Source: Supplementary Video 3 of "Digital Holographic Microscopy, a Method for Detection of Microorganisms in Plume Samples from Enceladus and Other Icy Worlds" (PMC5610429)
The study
The authors test how well a label-free holographic microscope with no moving parts can find and count microorganisms in dilute water samples, using laboratory bacteria and two natural samples from the Canadian High Arctic, with future missions to icy moons in mind.

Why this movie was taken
It is one of a pair (amplitude and phase) of thawed ice from inside White Glacier, Axel Heiberg Island, after overnight incubation in half-strength 2216 marine broth. The sample was concentrated 50-fold by filtration. No stain or fluorescent marker is used; illumination is 405 nm. Grey levels come from a hologram reconstructed at one focal plane in a chamber about 0.8 mm deep, so objects away from that plane appear as rings or fringes. Median subtraction was applied, which suppresses anything stationary. This is probably the amplitude version, but the paper does not say which of the pair is which. Single panel, scale bar 10 µm. No clock is printed and the frame interval for this movie is not stated.

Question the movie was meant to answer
What objects can be seen in the glacier sample after incubation in broth, and how, if at all, do they move?

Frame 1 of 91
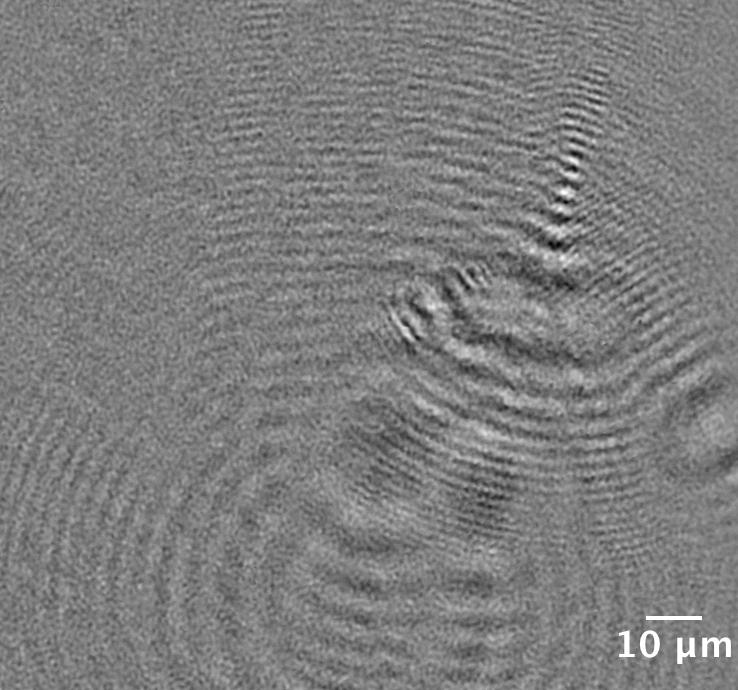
The suspension holds whatever survived inside White Glacier ice: probably bacteria, perhaps other microbes, together with mineral grains and organic debris concentrated by the same filtration. In glacier ice generally, cells persist in a cold, nutrient-poor state, some in the thin liquid veins between ice crystals. Thawing restores liquid water, and the broth supplies peptides and other nutrients, so viable cells can resume metabolism, grow and, if they have flagella, use ion gradients across their membranes to swim. The movie tests whether anything here does so. A swimmer should follow its own path, with runs and turns, whereas dead cells and grains only jitter by Brownian motion, sink or drift together with the fluid.

At this moment no cell can be recognised at the reconstructed plane. Several bodies lie above or below it, scattering light into overlapping arcs, with a more compact ring at one edge that probably comes from a small object nearer focus. The irregular, coarse pattern near the centre could come from a larger particle, an aggregate or several neighbours; ring width reflects defocus, not body size. Because median subtraction suppresses stationary material, these bodies probably move or change during the recording, but one frame cannot separate swimming from drift, and attached cells could be present unseen.

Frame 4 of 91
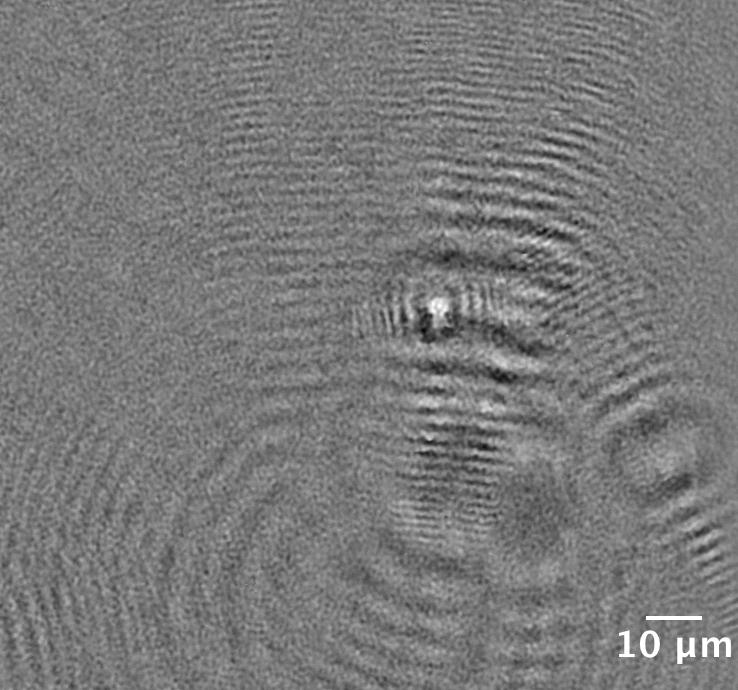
Bodies in the melted ice now move on separate courses, which is the first hint of active swimming. The coarse central pattern is two overlapping bodies: brought to focus, one is a thin, gently bent filament about 24 µm long that advances roughly 10 µm toward the upper left, nearly lengthwise, and the other is a straight rod about 6 µm long, nearer the focal plane, that moves only 1–2 µm. The ringed body, an elongated rod, covers about 12 µm in a similar direction. Two more rods below them, seen as soft shadows, travel about 10 µm the opposite way, narrowing the gap between them and the ringed body. A single uniform current or settling cannot carry bodies in opposite directions. The two groups lie at different depths, however, so shear or recirculation could, and flagellar propulsion is probable, not shown. Without a frame interval, speed cannot help separate the two.

The filament's fan of scattered light swaps sides between successive frames as its bow reverses, so the curved body is turning over. Brownian rotation could do this as well as propulsion. The compact bright spot that appears in the last frame is the small rod showing through the shifting scatter.

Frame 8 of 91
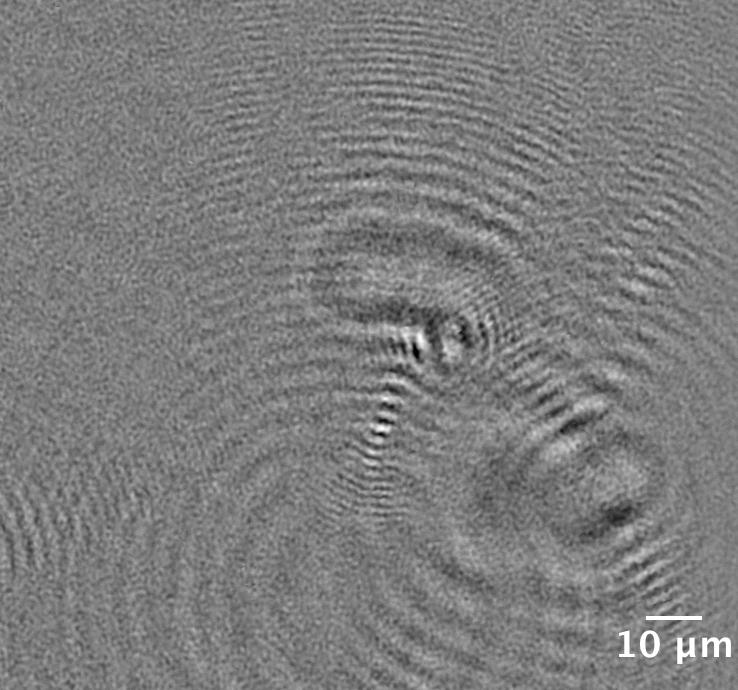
The bent filament keeps advancing while its body turns over. It covers about 12 µm along its earlier course, and its narrow fan of scattered light points one way in one frame and almost the opposite way in the next, as the curvature of the body reverses. A swimming bacterium's body does roll and wobble against its rotating flagella, but Brownian rotation is still possible. The compact object beside it is a separate, smaller rod: it shifts about 5 µm away from where it had lingered, and the two features that it ends with, one ringed and one sharply fringed, come from a single straight body whose scatter overlaps the filament's.

The ringed body, a rod about 10 µm long, advances another 12 µm or so in fairly even steps, along its own long axis. Its rings stay about as broad, so it keeps roughly the same depth rather than leaving the focal plane. The soft shadows of the two oppositely moving rods now merge with its rings, so in the frames as shown their course is hard to follow.

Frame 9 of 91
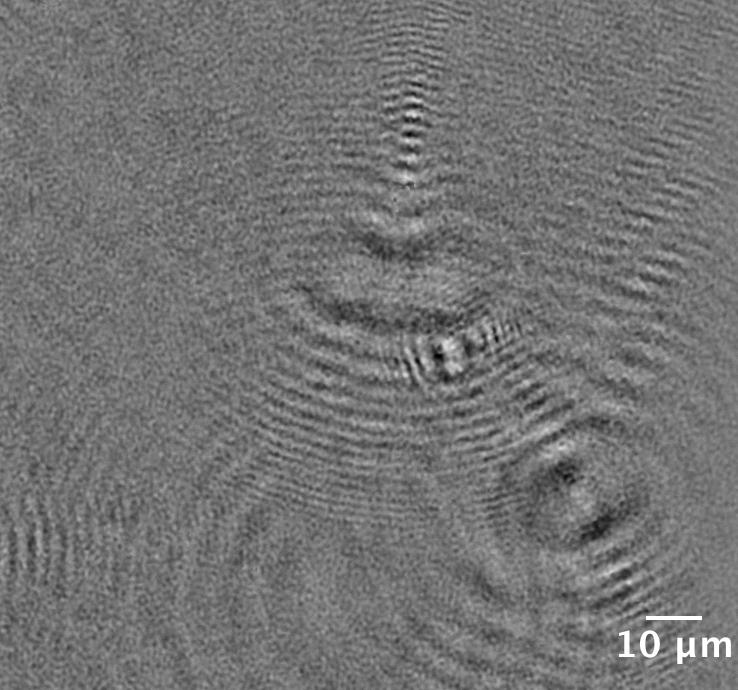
The bent filament above the compact object turns over within one frame while it moves on. Its narrow fan of scattered light jumps from one side to the other, the broad arcs switch to the opposite side, and its bow reverses with them, the fan lying on the concave side both times. A curved body gathers light on its concave side, so this is what a roll about the long axis would produce. The filament advances about 4 µm meanwhile, nearly lengthwise. A body rolling against its flagella would do this, but without the frame interval a single reversal cannot exclude Brownian rotation.

The compact object moves about 3 µm, and its two features give way to one bright core with fringes on both sides, as expected of one short rod rather than two cells. The lower body shifts about 5 µm along its own axis. Fringes at the field margins barely move, which argues against one uniform current carrying everything, although flow may differ with depth.

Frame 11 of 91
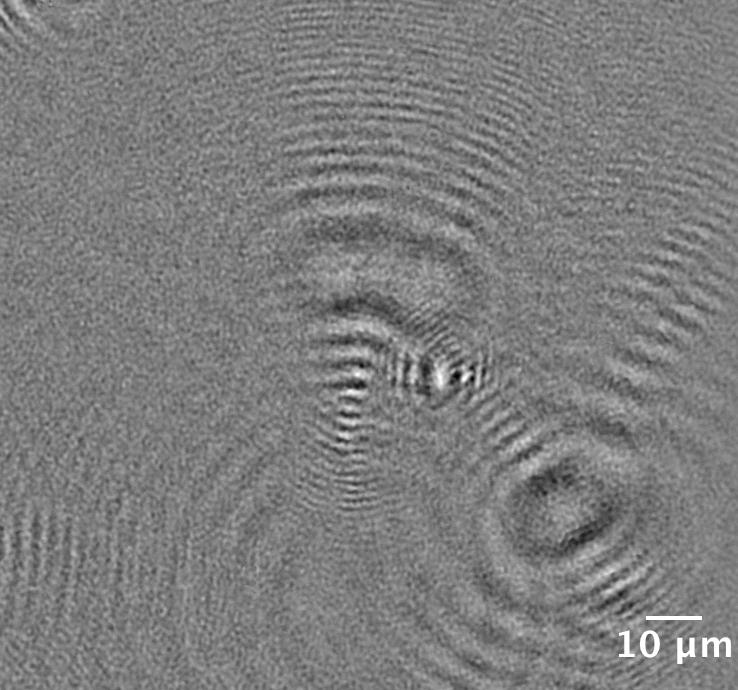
The bent filament has turned over again, so its bow has now reversed repeatedly. Its narrow fan of scattered light, directed away from the compact object in the last note, now points down beside it, and the broad arcs have crossed to the other side. The body itself moves about 5 µm along nearly the same course. Repeated reversal along one axis favours a curved cell rolling about its length as its flagella turn, since Brownian tumbling should also swing the long axis, which stays close to the direction of travel. Sparse sampling could hide intermediate poses.

The compact object moves roughly 4 µm, and the line of its side fringes turns by about 25–30°, supporting one elongated body that is reorienting. The lower body shifts about 4 µm along its own axis. Fringes newly visible at the upper left margin suggest another body arriving there, whether swimming or drifting.

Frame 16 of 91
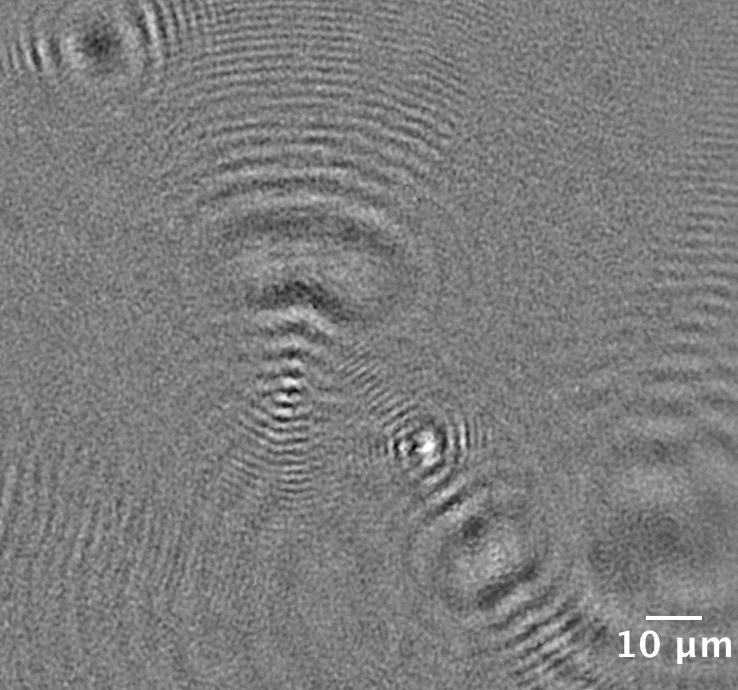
Several cells in the thawed ice are now probably swimming: four bodies hold steady, separate courses. The compact one travels about 13 µm at a near-even pace, the bent filament 12 µm sideways, the lower body 16 µm obliquely, and a newcomer crosses the top margin near the upper left corner and keeps moving inward. Each moves roughly at right angles to the axis of its scattered fringes. Rods scatter most strongly across their length, and brought to focus these bodies are indeed rods, about 5 to 10 µm long, plus the filament, all travelling lengthwise, as flagella would drive them. Depth-dependent flow that aligns rods remains possible but is less convincing.

The filament's fan keeps switching sides while its course persists. A bent body rolling about its long axis would do this, with its concave side concentrating light into the fan and its convex side spreading it into arcs. At about 24 µm it is long for one bacterium and may be a filament of undivided or chained cells. Known flagellated bacteria counter-rotate as they swim (PMC10866024), but sparse sampling prevents any estimate of roll rate.

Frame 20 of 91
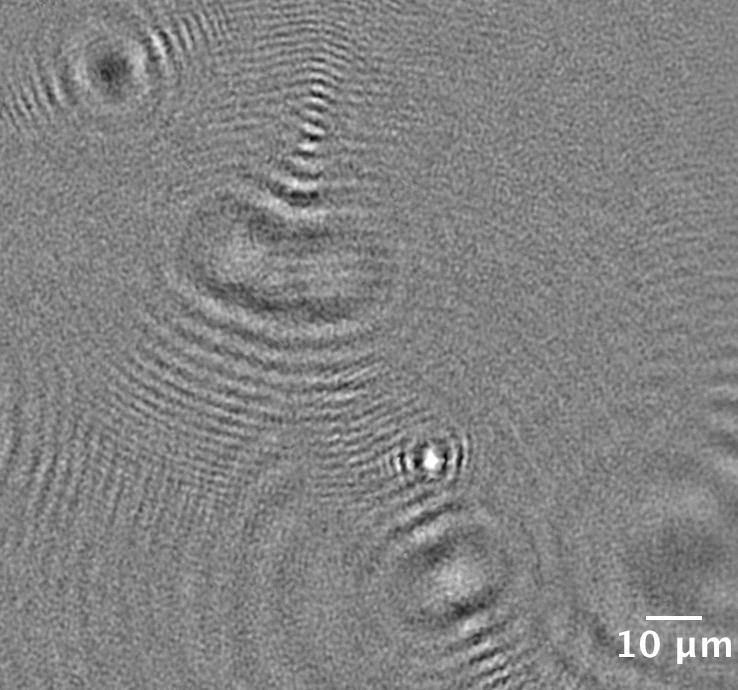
The upper body is a bent swimming cell, probably rolling about its long axis while it moves forward. Its scattered light passes from a narrow fan on the side facing the compact cell, through a nearly symmetrical pattern on both sides, to a fan on the opposite side. In the middle state the body looks almost straight, as it should when the bend faces the viewer; a swinging tilt fits less well. Meanwhile the body advances about 4–5 µm along its previous course. In known flagellated bacteria, the body rolls to balance the torque of the rotating flagella.

The lower body moves about 7 µm obliquely, still lengthwise. The two oppositely moving rods, seen as a large, faint body beyond it, carry on toward the margin. The compact cell covers only about 2 µm while its fringe axis tilts and returns, so it probably wobbles. Only two of these frames are new images and the others repeat them, so the lower body's shorter distance is not a slowdown: each new image still shows a step of 3–4 µm. The compact cell's nearly absent last step is its own.

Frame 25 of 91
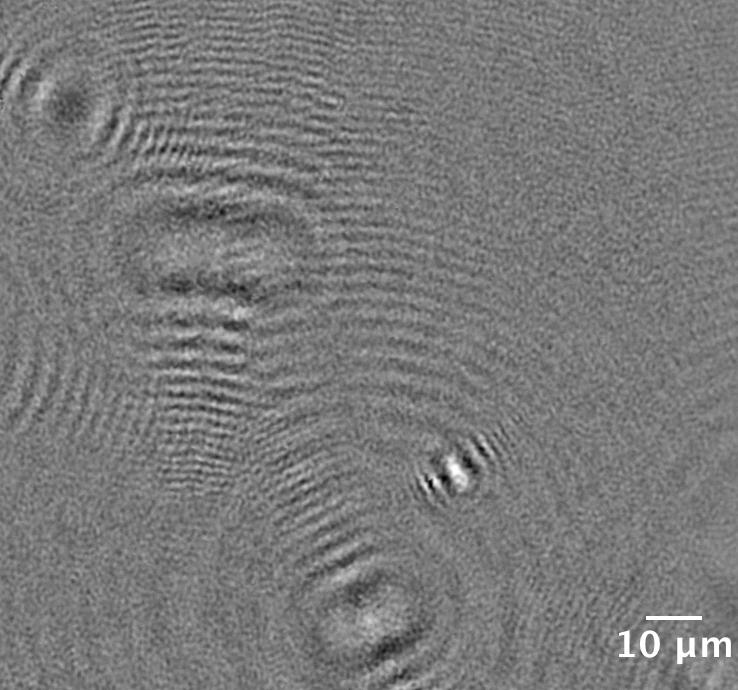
The cell at the upper left has probably made a turn: it slows almost to a stop, shifts sideways, then heads off obliquely toward the left margin, about 10 µm in all. Its course swings by about 60° from its earlier inward, downward run, and its fringe axis swings by a similar amount to end nearly at right angles to the new path, so the body itself has reoriented to swim lengthwise. It does not go back to the top margin through which it came. This is stronger evidence for self-propulsion than a steady course, because its neighbours do not turn with it. Known bacteria turn by changing flagellar rotation, but the mechanism is not visible here.

The bent cell covers about 12 µm and the lower one 15 µm along their earlier courses. The bent cell's fan repeatedly swaps sides and finally widens, fitting continued rolling. The compact cell moves along a crooked path, with only about 5 µm of net travel, while its fringe axis swings widely and partly returns. It may be turning repeatedly or swimming weakly; Brownian rotation could contribute.

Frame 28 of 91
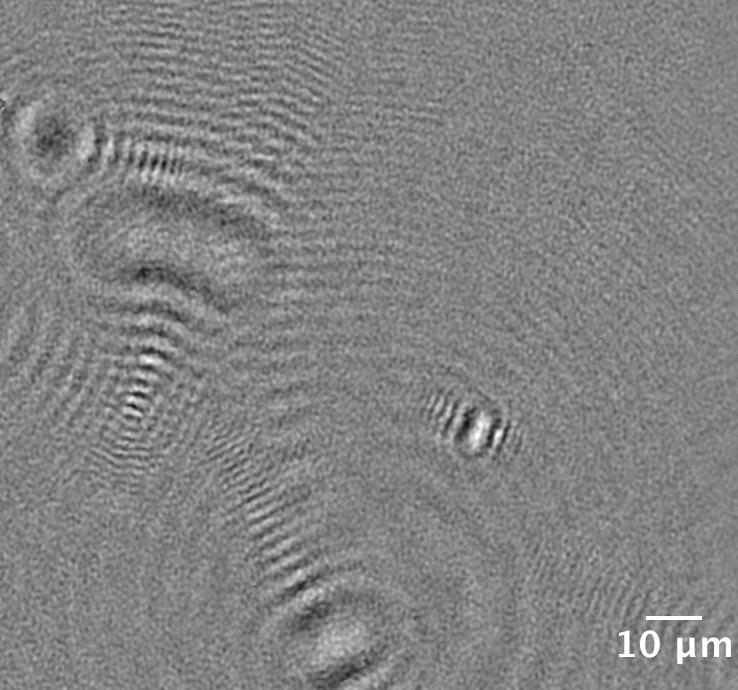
The compact cell has probably ended its bout of turning and begun a straight run. Its fringe axis swings by about 70°, then changes only slightly, while the cell travels about 8 µm away from the lower cell, almost at right angles to the new axis. Reorientation followed by lengthwise travel resembles a bacterial turn and run, so Brownian rotation now looks less likely as the main cause of its earlier crooked path.

The upper-left cell covers about 7 µm, and its fringe axis rotates by another 20–30° as it curves along the margin, probably still steering lengthwise. The lower cell moves a similar distance obliquely, nearly opposite to the compact cell. These separate courses and turns fit self-propulsion better than shared flow, though depth-dependent currents remain possible.

The upper bent cell advances about 7 µm. Its fan swaps sides and returns, as continued rolling would produce, and the whole pattern tilts slightly, suggesting a gentle change of heading.

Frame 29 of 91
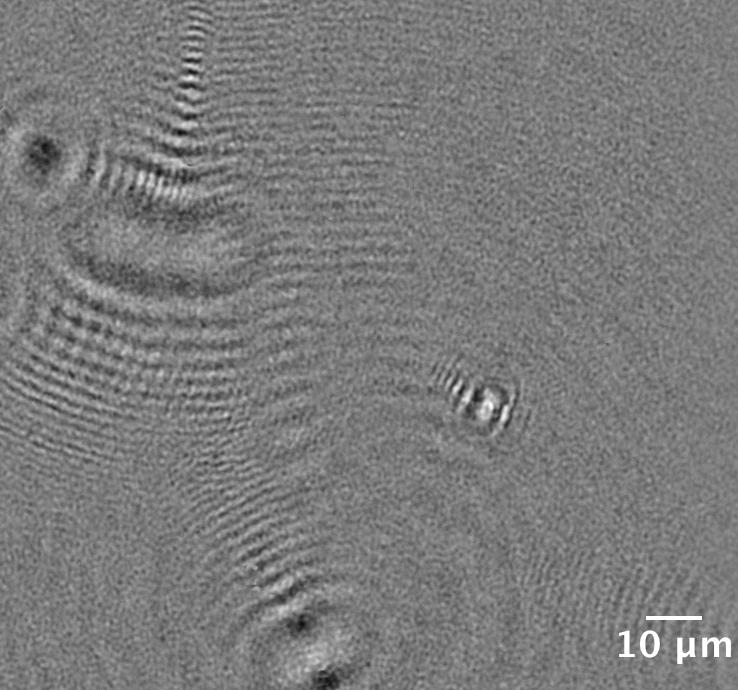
The upper bent cell has probably rolled over about its long axis, by half a turn or an odd number of half turns, since the last frame. Its two dark bands bowed away from the lower cell and now bow toward it, while its fan of scattered light has jumped to the opposite side. In both frames the fan lies on the concave side, as expected if the curved body gathers light there. Crossing the focal plane could also swap the fan, but the cell stays similarly blurred. It moves about 4 µm sideways meanwhile, so roll and forward travel continue together.

The compact cell extends its run by nearly 5 µm, still roughly at right angles to a fringe axis that hardly turns; its core gains a ring, probably as it tilts or changes depth. The lower cell travels a similar distance in almost the opposite direction. The upper-left cell creeps about 3 µm along the margin, its centre darker and rounder, perhaps because it is tilting toward the viewing axis.

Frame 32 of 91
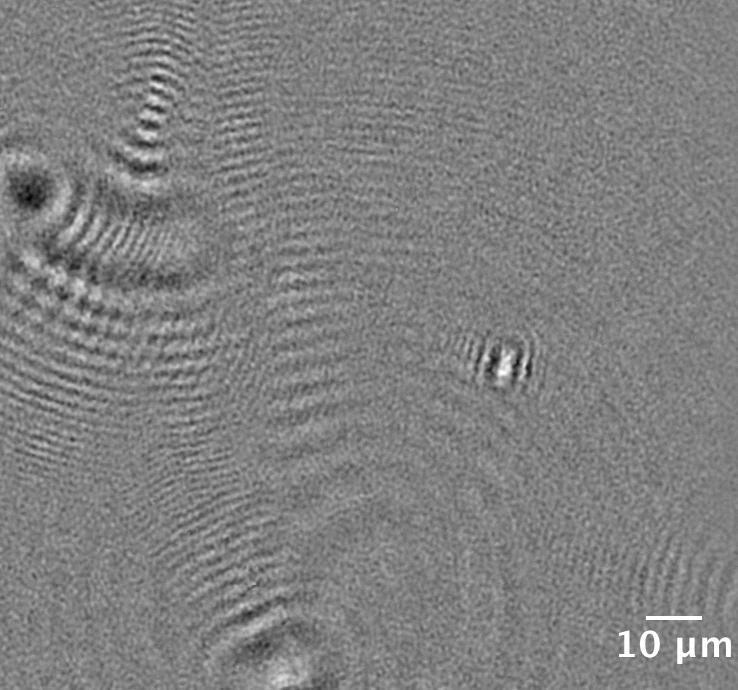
The bent cell has probably kept rolling: its two dark bands reverse their bow and then return, and its fan of scattered light reaches the opposite side and comes back, always on the concave side. The cell meanwhile moves roughly 6 µm sideways on its earlier course. Forward travel through each reversal fits a curved body counter-rotating against its flagella, though the sampling could miss whole turns.

The compact cell extends its run by about 8 µm. Its fringe axis turns roughly 15–20° and stays nearly across its path, suggesting gentle steering. The upper-left cell curves 7 µm along the margin and the lower one moves a similar distance, partly leaving the field; both still probably travel lengthwise.

The four cells cover similar ground despite different headings, on average 3–4 µm for each new image, and their steps do not rise or fall together. That suggests comparable average swimming speeds in the plane. Because some frames simply repeat the previous image and no interval is given, these step lengths cannot be turned into speeds.

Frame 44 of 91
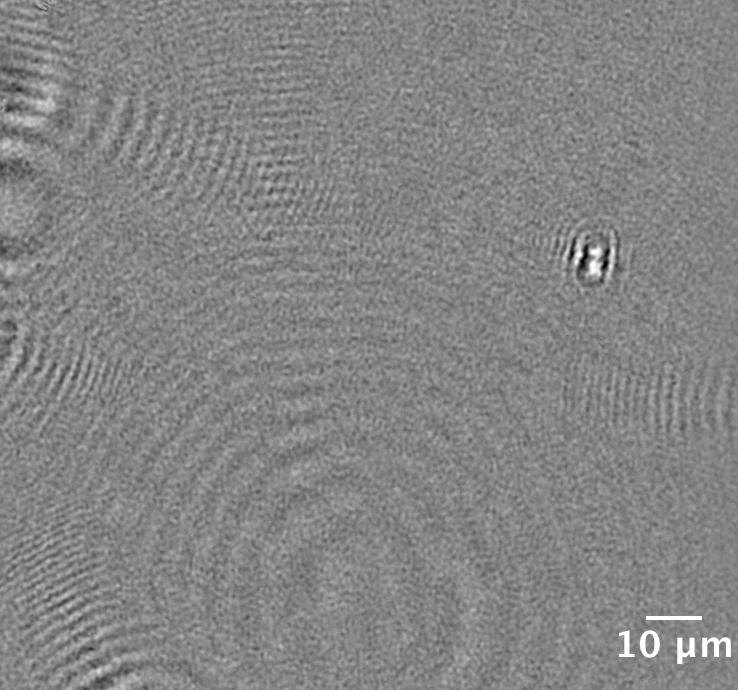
The thawed-ice cells are almost certainly swimming: six bodies each cover about 25–35 µm on diverging headings, each roughly along its inferred long axis. One, just beyond the right margin, runs straight upward at almost the same depth as the bent cell, which moves sideways, so flow layered by depth cannot explain both. The upper-left cell slides down the opposite margin past the bent cell, and neither deflects, as expected because they lie more than 300 µm apart in depth. A longer rod comes up along the left margin, deeper still, and reaches the upper left corner. The lower cell keeps its oblique course and its body crosses the bottom margin, leaving only its upper fan in view.

The compact cell swings its fringe axis by roughly 40° in one early step, then holds it through a long oblique run before swinging back. Its later travel is about half its earlier travel, a drop its neighbours do not share, so it probably slows before turning. Its two bright lobes, 3–4 µm apart, belong to a single rod about 5–6 µm long when brought to focus; a dividing pair is not resolved.

The bent cell's fan reverses, returns and becomes nearly symmetrical as it exits, fitting continued rolling during propulsion.

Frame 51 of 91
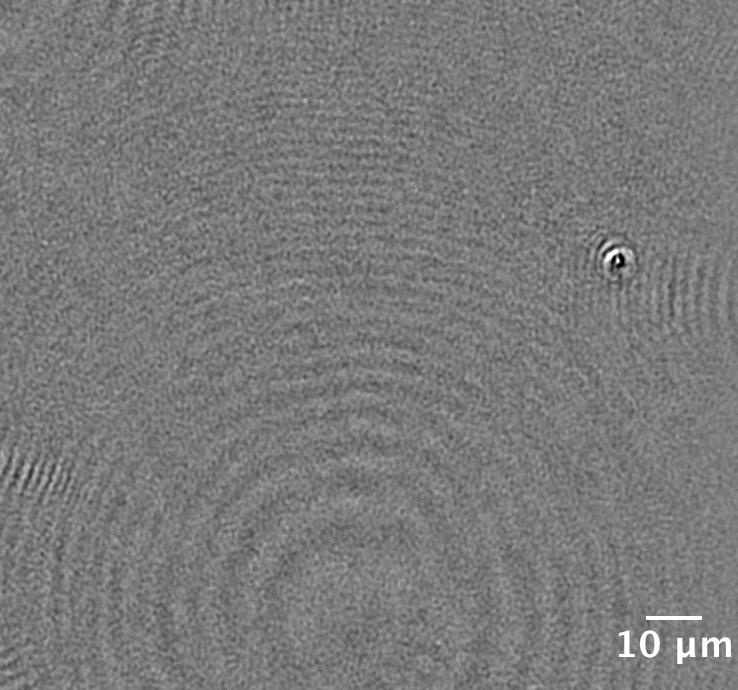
The compact cell has turned toward the viewing axis, so most of its swimming is now hidden in depth. It moves only about 5 µm away from the centre and then jogs sideways, while its two bright lobes collapse into a small, round, dark-cored ring. Brought to focus, its outline shortens from about 5 µm to 1.5–2 µm, as a single rod seen nearly end-on would, and it climbs about 15 µm toward the focal plane.

Its neighbours keep travelling. The cells at the two side margins cover roughly 18–20 µm in opposite directions, each still across its fringe axis, while the last scatter from the bent and lower cells leaves the field. The long rod near the upper left heads out past the top margin, its fan turning about 20° as if it steers gently.

A very defocused body below centre stays in place, yet its broad rings spread and their brightest arcs swing upward. It is an irregular, elongated body about 20–25 µm across, several hundred micrometres from the focal plane, and probably attached at or near a chamber wall. Parts of it change while its position does not, so it moves or is stirred without swimming away.

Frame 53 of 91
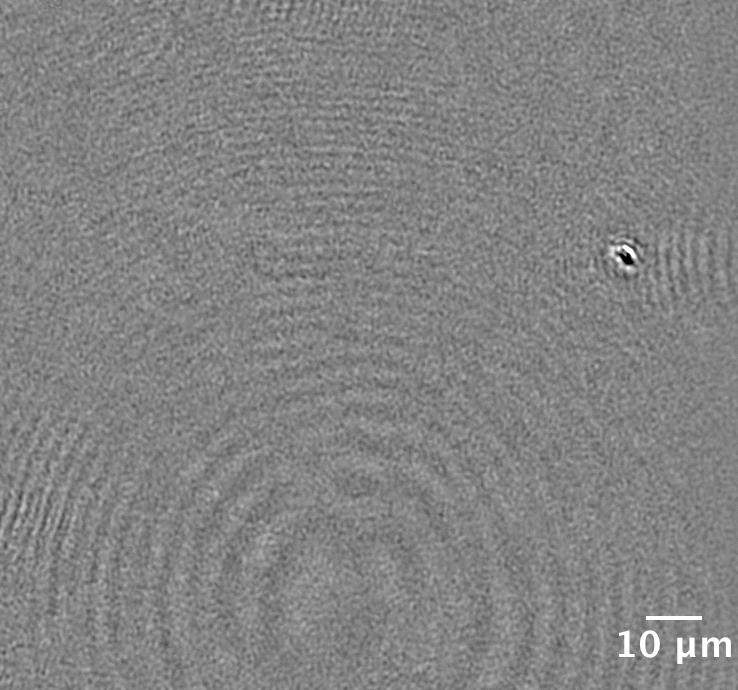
The compact cell is probably swinging back out of its near end-on pose, which supports one tilting rod over a dividing pair. Its round, dark-cored ring first tightens, then gives way to a slanted dark core about 2–3 µm long and roughly half as wide, with no constriction resolved. The smaller rings show that it is also reaching the focal plane, which sharpens its outline too. It shifts only about 2 µm sideways and a couple of micrometres in depth, so it may have slowed while reorienting, as in a bacterial turn.

The two margin cells do not pause: both advance about 8–9 µm, in opposite directions, so the compact cell's small step is its own behaviour rather than a shorter sampling interval. The deep body below centre stays in place while its brightest arcs spread toward its upper-left side, as parts of it shift. Fine fringes strengthening at the top margin are probably the outer end of the deep body's fan, because such fringes grow finer with distance from their source.

